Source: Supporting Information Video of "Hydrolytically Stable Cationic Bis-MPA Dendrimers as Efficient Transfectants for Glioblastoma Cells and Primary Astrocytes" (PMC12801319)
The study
The authors make bis-MPA polyester dendrimers of generations 1 to 3 with cysteamine (CYS) or 2-(dimethylamino)ethanethiol (DA) end groups, and test them as carriers of siRNA into T98G human glioblastoma cells and mouse primary astrocytes. They also measure how the cells tolerate different dendrimer doses.

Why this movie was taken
To watch live T98G cells in culture during exposure to G3-CYS, the third-generation cysteamine dendrimer, at 10 µM. The text mentions no siRNA for this recording. It is a single grey-scale field that looks like transmitted light, with no visible fluorescent marker; the imaging mode is not stated. The black side bars are padding. Playback is stated as 32× real speed. The frame interval, total real duration and exact frame of dendrimer addition are not stated, and there is no printed clock or scale bar.

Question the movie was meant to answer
Does the appearance of T98G cells change after G3-CYS is added and, if so, how, where and when?

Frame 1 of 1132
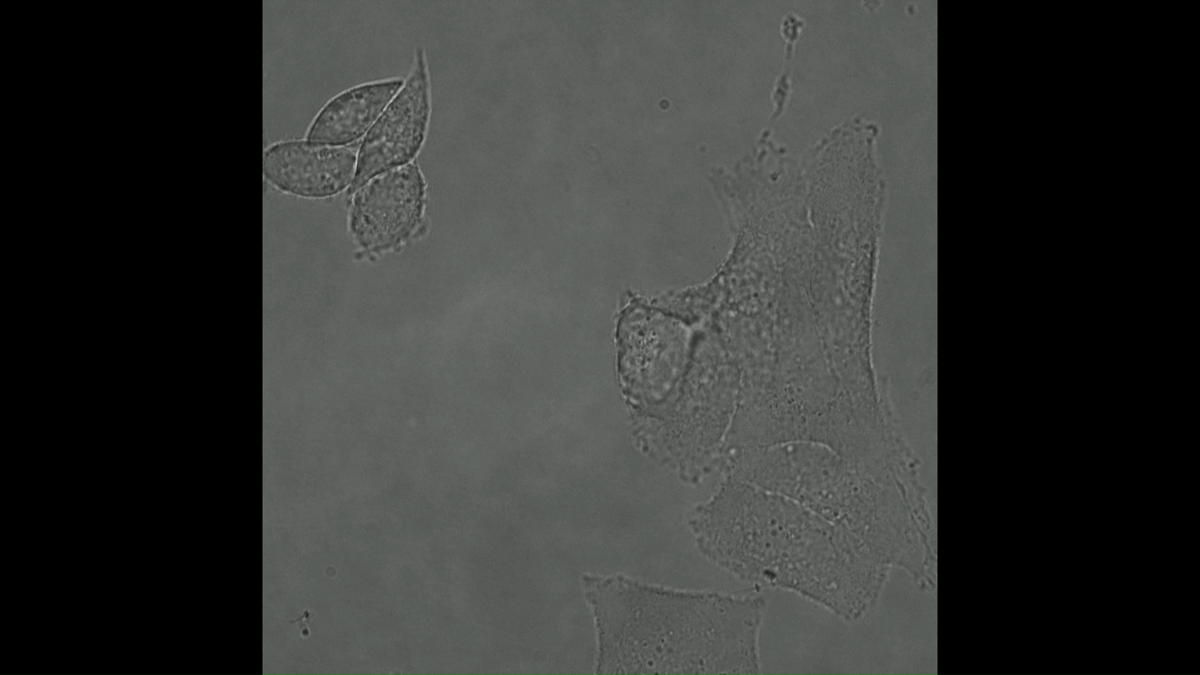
T98G glioblastoma cells live as an adherent layer: actin and integrin adhesions hold each cell flat against the dish, while the plasma membrane and its ion pumps keep volume and ion gradients steady. G3-CYS challenges that surface. Its many terminal amines should be largely protonated at neutral pH, so it probably binds anionic sulfated proteoglycans and lipids. In other polycation work, such binding leads to endocytosis, which is the route wanted for siRNA delivery, but at higher doses it can also destabilise plasma, endosomal or mitochondrial membranes. The experiment asks which response dominates at 10 µM, without siRNA mentioned.

At this point the cells look attached and intact. Most are spread so thin that they barely refract light, and they overlap their neighbours, with ruffled or finely fringed margins that suggest active actin. A beaded strand beyond one margin is probably a retraction fibre or a thin, drawn-out process. A separate cluster of four cells is thicker and more sharply outlined, as is one cell lying against the spread group; these may be less spread or recently divided. Granules and vesicles, probably endosomes, lysosomes or lipid droplets, dot the cytoplasm. No cell shows obvious blebbing or swelling, so this serves as the reference state, although the dendrimer may already be present.

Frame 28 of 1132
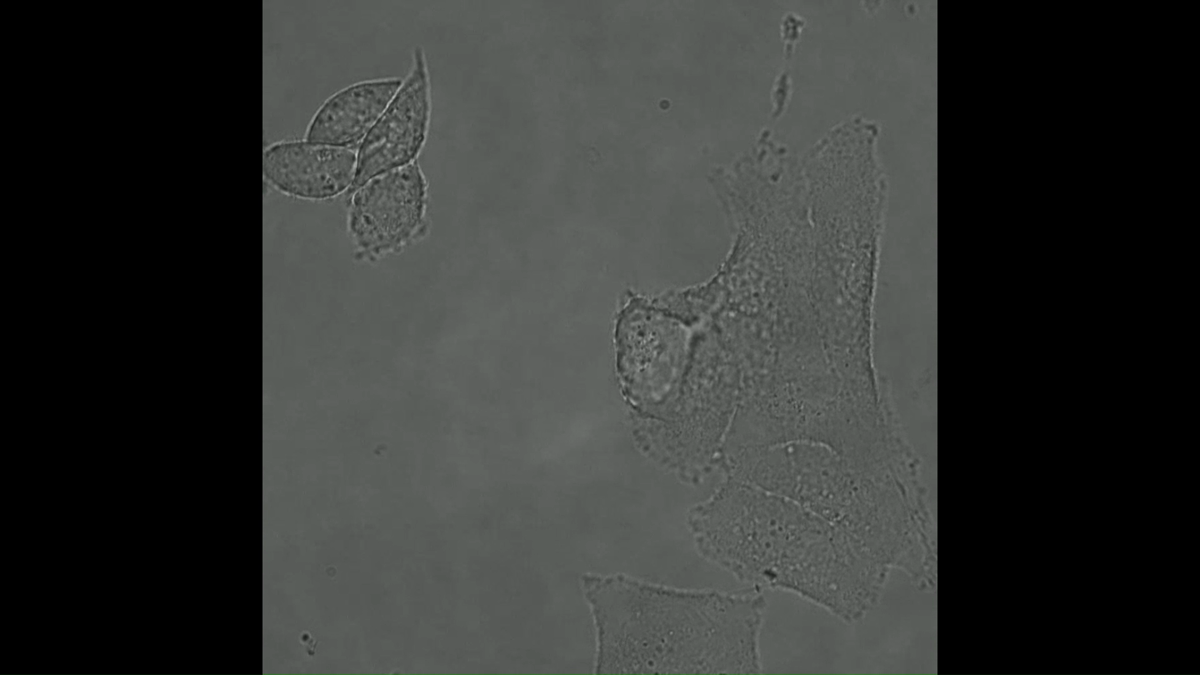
The T98G cells hold their adhesions and volume steady for roughly the first 24 frames: margins, boundaries and most granules stay in place, with no retraction, blebbing or swelling. Then, at about frames 25–28, the whole field jolts by a small fraction of a cell width and the light level begins to fall. Liquid being added to the dish would nudge the sample and change the meniscus like this, so it is the best candidate for the arrival of G3-CYS. A knock to the stage is the alternative, and nothing here identifies the dendrimer itself.

At 32× playback and an ordinary video rate, the interval is about half a minute of real time. Inside the compact cluster, granules and the brighter streaks in the elongated cell look rearranged, but this coincides with the jolt, so a slight shift in focus could explain it as well as organelle transport. Polycation binding or endocytosis in the last few seconds would be invisible without a label, and the cells show no gross membrane rupture or cortical contraction yet.

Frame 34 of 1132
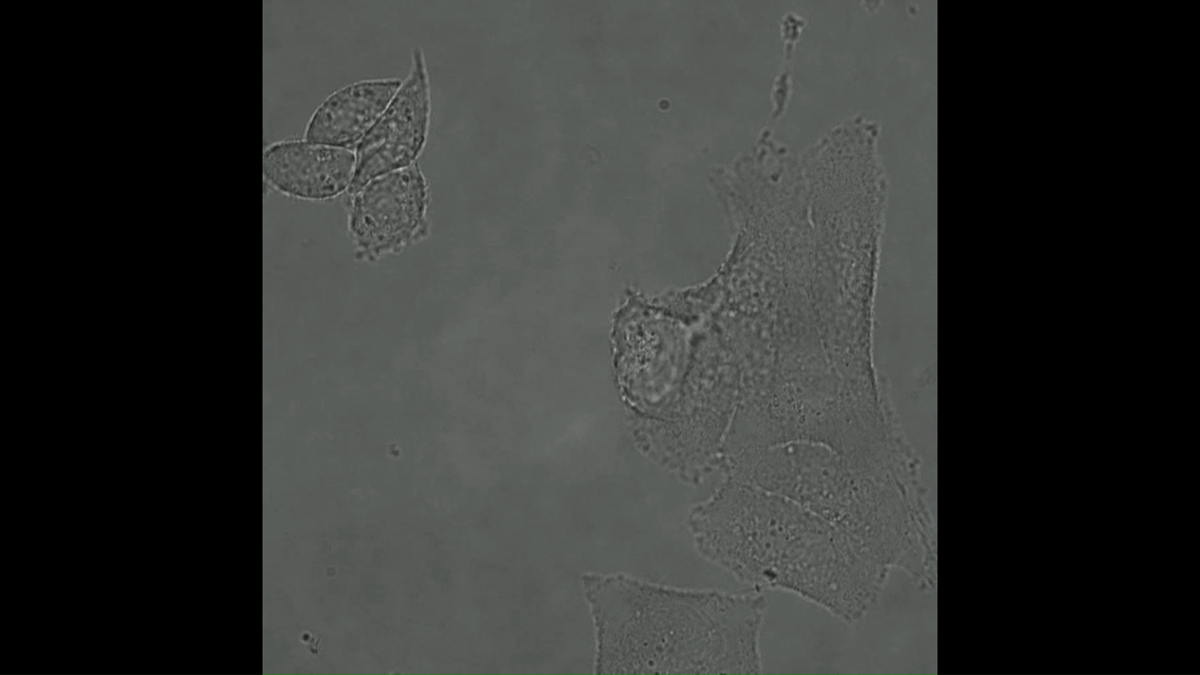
The T98G cells begin to change within seconds of the jolt, and they do so one by one. In the cluster, the upper cell loses its bright refractile rim from about frame 29, its elongated neighbour follows, and the granules of the lowest cell rearrange by about frame 33. The compact cell then reorganises its cytoplasm while its free margin starts to move outward and softens. Most of the spread group still looks as it did, and the separate spread cell is only starting to gain granule contrast.

A focus shift would alter everything together, yet the cells change at different moments and the beaded strand keeps its detail, so this is a real cell response. The medium also darkens slightly and lastingly, which fits added liquid. If G3-CYS has just arrived, water entry through a leaky membrane could round the surface and push the compact margin out. Calcium entry acting on the actin cortex could do the same, and neither is measured. No cell blebs, detaches or lyses, so adhesion outlasts this first surface change.

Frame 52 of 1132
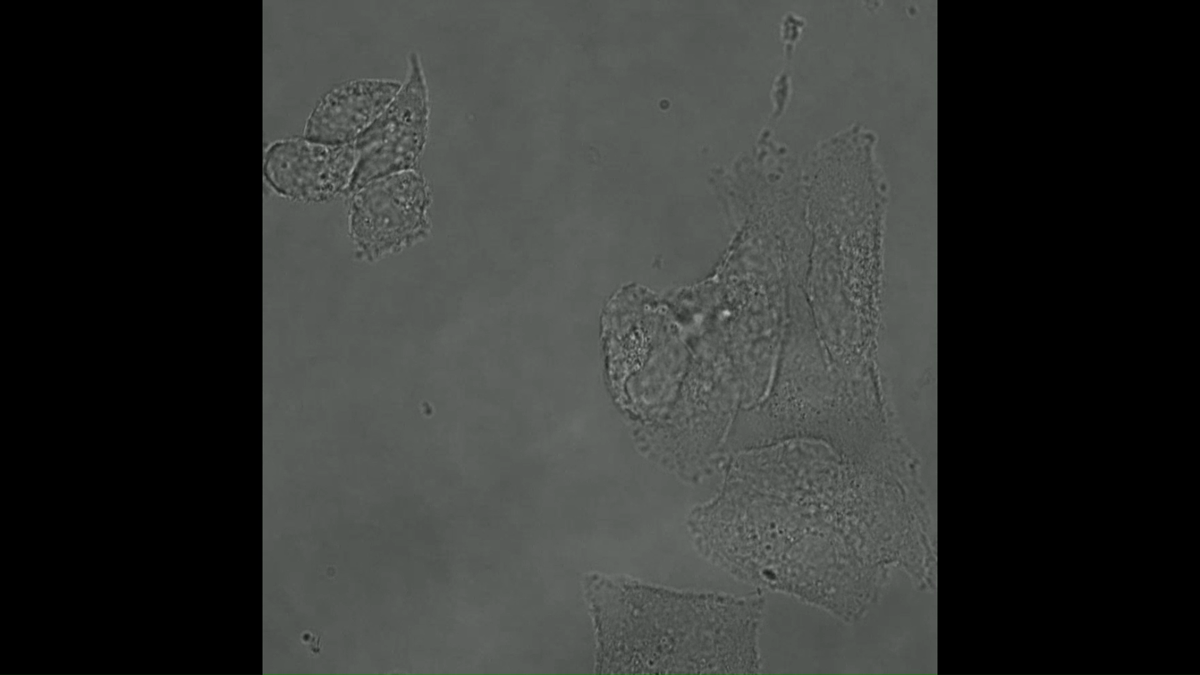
The response now spreads from cell to cell while adhesions hold. The separate spread cell changes first, by about frames 35–37, then the elongated cell and the two lower cells at about 40–43, the leftmost cluster cell at about 41–47 and the large cell at about 47–51. The compact cell's free margin keeps advancing, by roughly a sixth of the cell's original width, and the cytoplasm around its nucleus looks fuller. Spread cells gain relief: a curved ridge emerges in the large cell, granules and nuclear contours stand out, the elongated cell's border sharpens, and the line between the two lower cells fades. The leftmost cluster cell and its elongated neighbour become uneven, and their contact blurs.

Most fringed outer margins barely move, and the thin sheet below the compact cell has changed least, so cells are probably thickening over a fixed footprint. Water entry through a G3-CYS-permeabilised membrane is a plausible cause. Cortical contraction could also thicken the cells, but explains the advancing margin less well. The staggered order, with the beaded strand unchanged, makes focus a poor explanation. Uneven mixing, cell thickness or membrane coverage may set each cell's delay. No cell has visibly detached or burst, and permeability is not measured.

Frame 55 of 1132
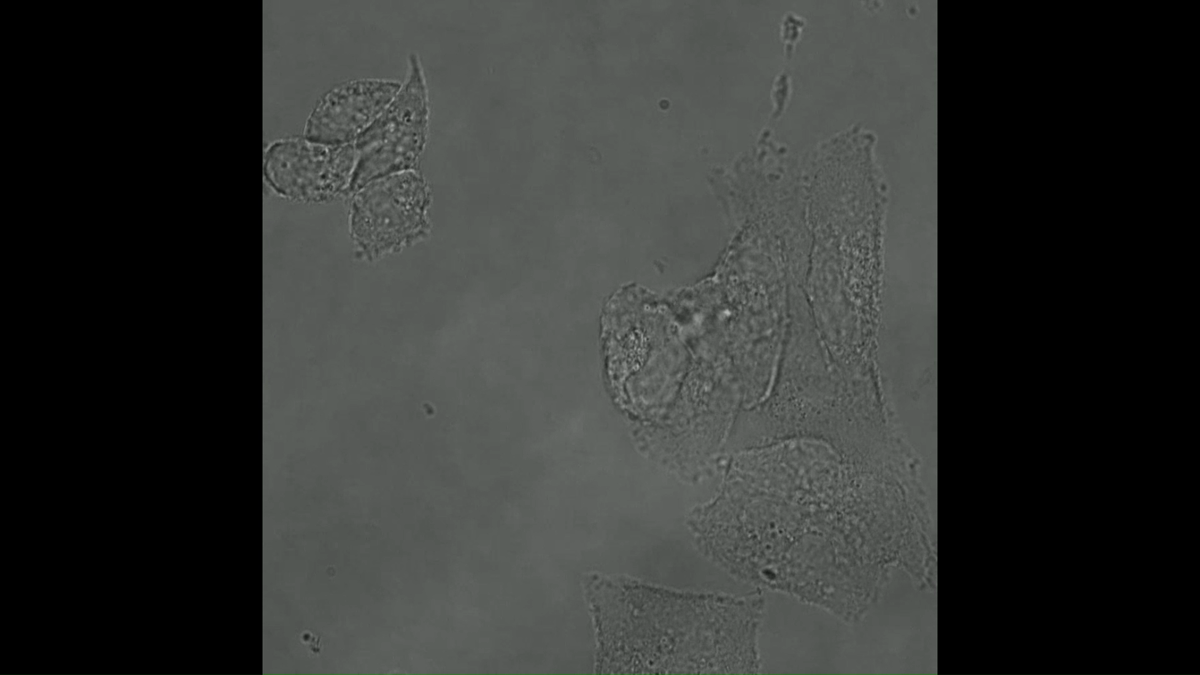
The T98G response continues inside the cells while their outlines hold. The large cell's curved ridge lengthens, a patch of granules comes up beside the cleft next to the compact cell, and in the lower cells rounded contours, probably nuclear envelopes, stand out from the granular cytoplasm. The compact cell's margin barely moves in these few seconds, and the fringed edges and four-cell cluster stay attached.

Only about three or four seconds of real time would pass at an ordinary video rate, yet the interior changes about as much as in the seconds before. Water entry could do this by diluting the cytoplasm and lifting the cell body around the nucleus over anchored edges. Cortical tension could add relief as well. The cell-free background and the beaded strand do not change in the same way, so focus is an unlikely cause. The compact cell, the large cell and the lower cells change most, while most of the cluster has slowed, which fits cells at different stages of one response. No blebs or rupture are visible, so the cells show no gross membrane failure.

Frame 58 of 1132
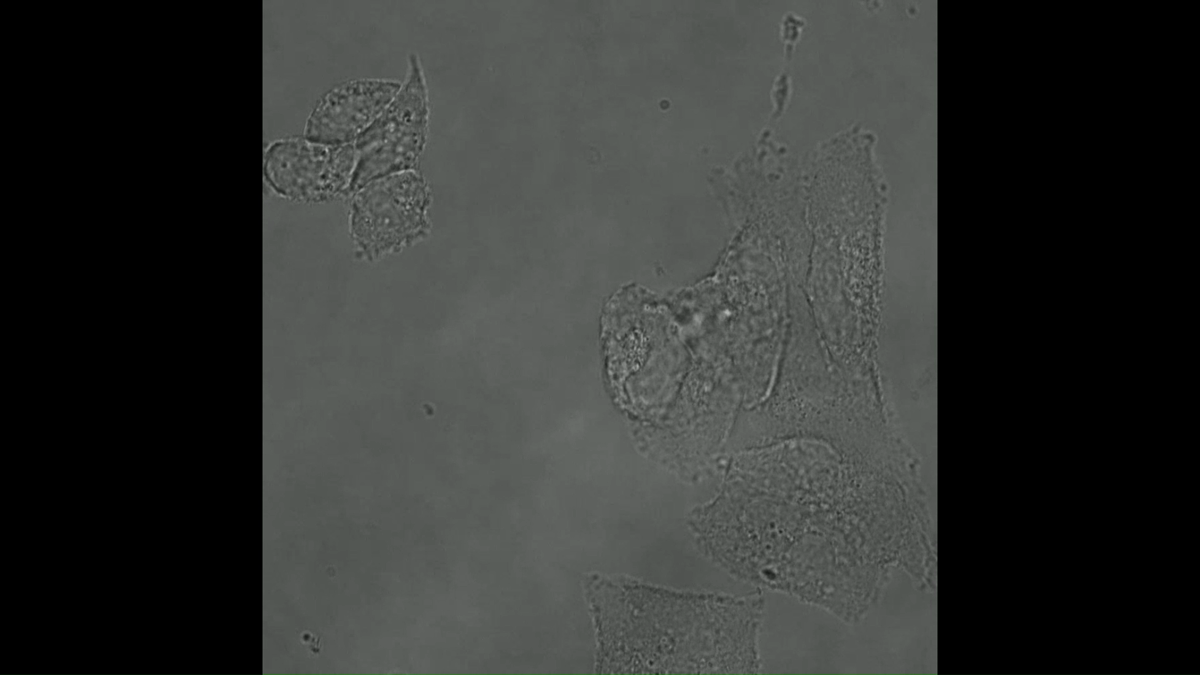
The T98G cells hold the shape they have just reached, with little change over two or three seconds of real time at an ordinary video rate. The compact cell keeps its fuller margin, the curved ridge in the large cell stays in place, the four-cell cluster remains joined, and the rounded contours in the lower cells persist.

That persistence suggests a lasting change in cell relief rather than a flicker in the image. It fits cell bodies that stay raised over anchored edges, though it does not separate swelling from cortical tension. The lack of a sudden jump argues against abrupt membrane rupture at this moment. Slow water entry could continue below what so short an interval can show, so this is a pause in the record and not evidence of recovery.

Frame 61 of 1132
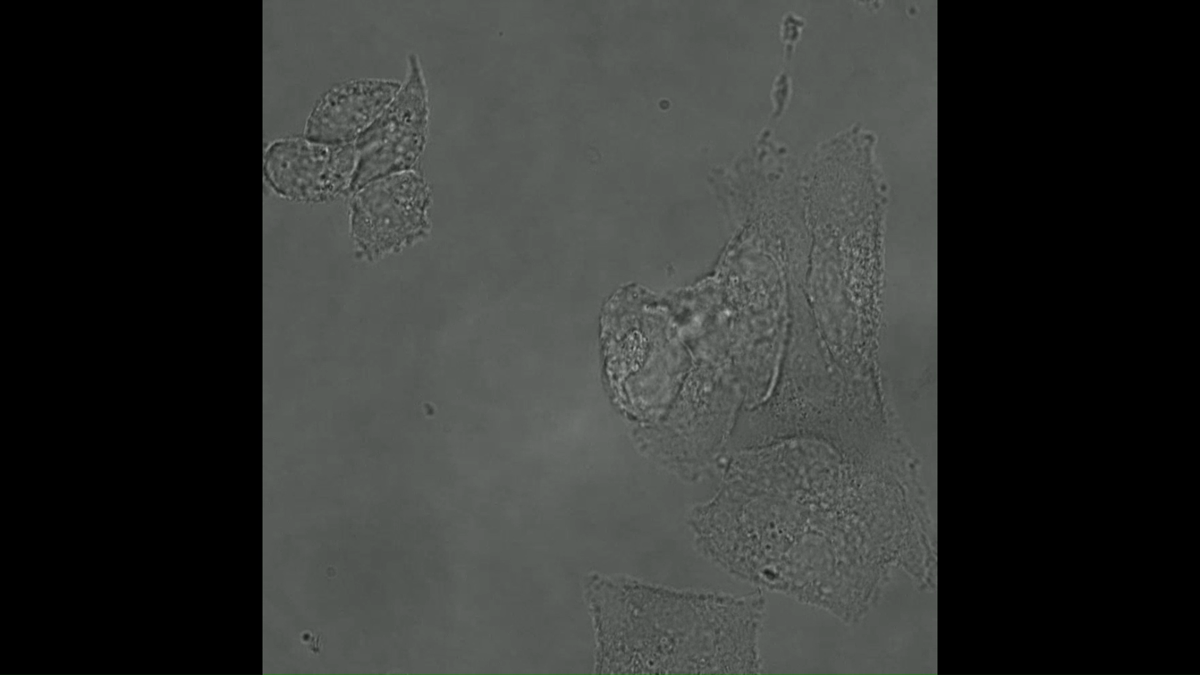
The T98G cells resume their shape change while their adhesions hold. In the large cell, the curved ridge now runs more continuously around the upper end of the cell body. In the lower cells, a rounded contour near the dark granules, probably a nuclear envelope, stands out better. The compact cell's margin moves out a little further, and in the thin sheet below it the dark spots of the fringe begin to fade, so the slowest cell now seems to be joining the response.

Slow water entry could do this by lifting cell bodies over fixed adhesions and diluting the cytoplasm, so that the nucleus differs more from it optically. G3-CYS permeabilising the membrane would be one possible cause, and cortical tension another. The beaded strand beyond the spread group keeps its detail over the same seconds, which makes focus drift a weak alternative. There is still no bleb, rupture or detachment.

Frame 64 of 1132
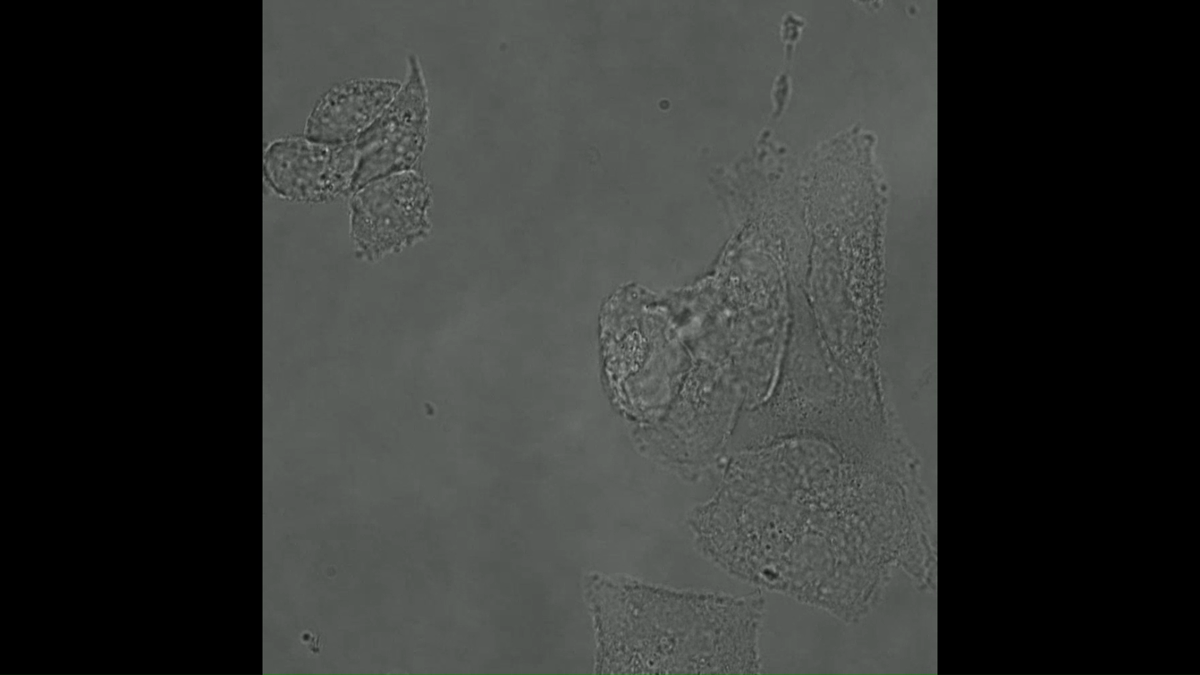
The thin T98G cell below the compact one is now changing its edge. The dark spots of its fringe keep fading, and a smooth curved line begins to appear just inside the margin. This could be the edge of the cell body rising, or membrane starting to part from the actin cortex, over a sheet that is still anchored. This cell lags the cluster and the compact cell by about half a minute of real time at an ordinary video rate, perhaps because it is so thin and well attached, or because it met the dendrimer later.

Elsewhere the response has slowed. The large cell's ridge and the nuclear contours in the lower cells persist, the compact cell's contact with the spread group holds, and the cluster stays joined. The cells have not returned to their reference shape. No bleb, rupture or detachment shows that a membrane has failed, and the cause of the relief is still not measured.

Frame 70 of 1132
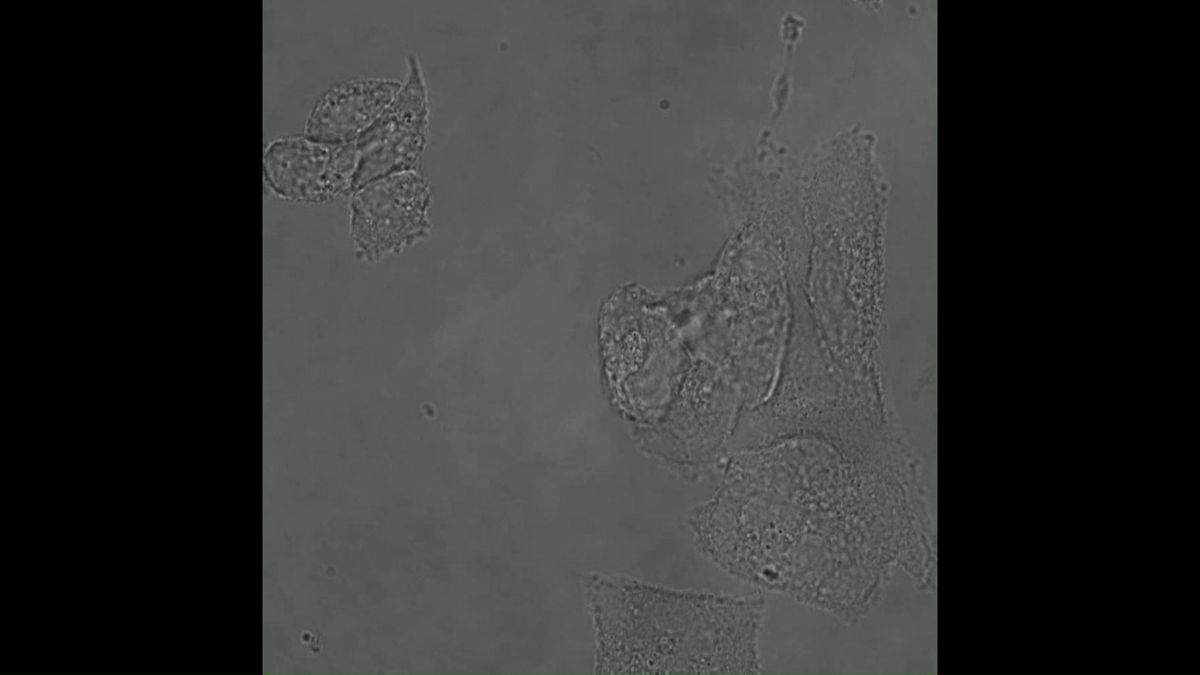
The edge change in the thin T98G cell below the compact one is building. The smooth curved contour just inside its fringe lengthens along most of the margin, a second faint line crosses the clear cytoplasm further in, and the fringe loses more of its spots. This is what swelling or cortical tension over fixed adhesions would produce, with a thicker cell body rising above an anchored lamella. Membrane parting from its cortex is another possibility, but nothing here tests it.

The contour grows from frame to frame and then persists, while the rest of the spread group changes little, so it is a local cell response rather than a change of focus. The compact cell's outer edge moves only slightly. Boundaries in the spread group and the four-cell cluster hold, without blebs or rupture, so G3-CYS has caused no gross membrane failure that can be seen yet.

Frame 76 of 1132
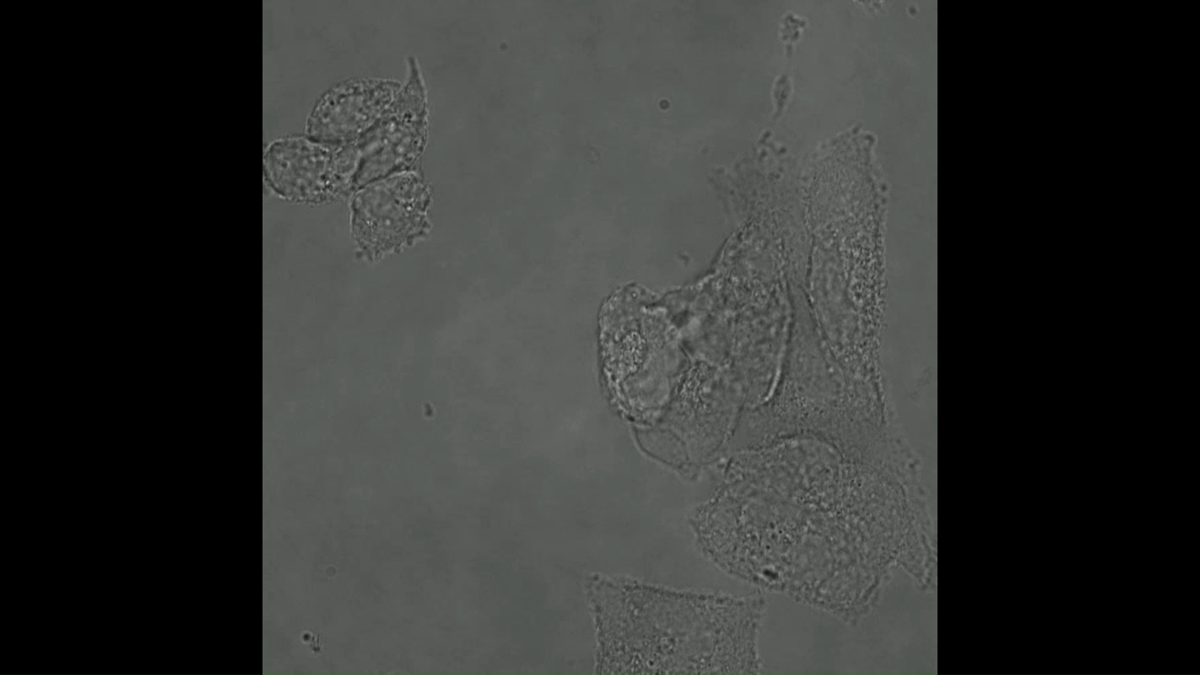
The thin T98G cell below the compact one is rounding up its free edge. Its fringed margin is replaced by a smooth, sharply bounded curve, and a second faint arc crosses the clear, granule-poor cytoplasm just inside it. This fits plasma membrane lifting from its actin cortex, or fluid filling the lamella, so that the edge thickens and refracts light more strongly. It could be an early bleb, with the inner arc marking the old cortex or the thicker cell body. G3-CYS weakening membrane–cortex attachment or letting in ions and water could produce it, but neither is measured here.

The edge sharpens over several frames from the contour seen earlier, while its position hardly advances. The compact cell's margin still creeps outward, by now about a quarter of the cell's original width since the response began. The beads of the strand beyond the spread group also change texture, so they are probably membrane-bound cell fragments responding in their turn. The other spread cells and the cluster largely hold their footprints, without visible rupture or detachment.

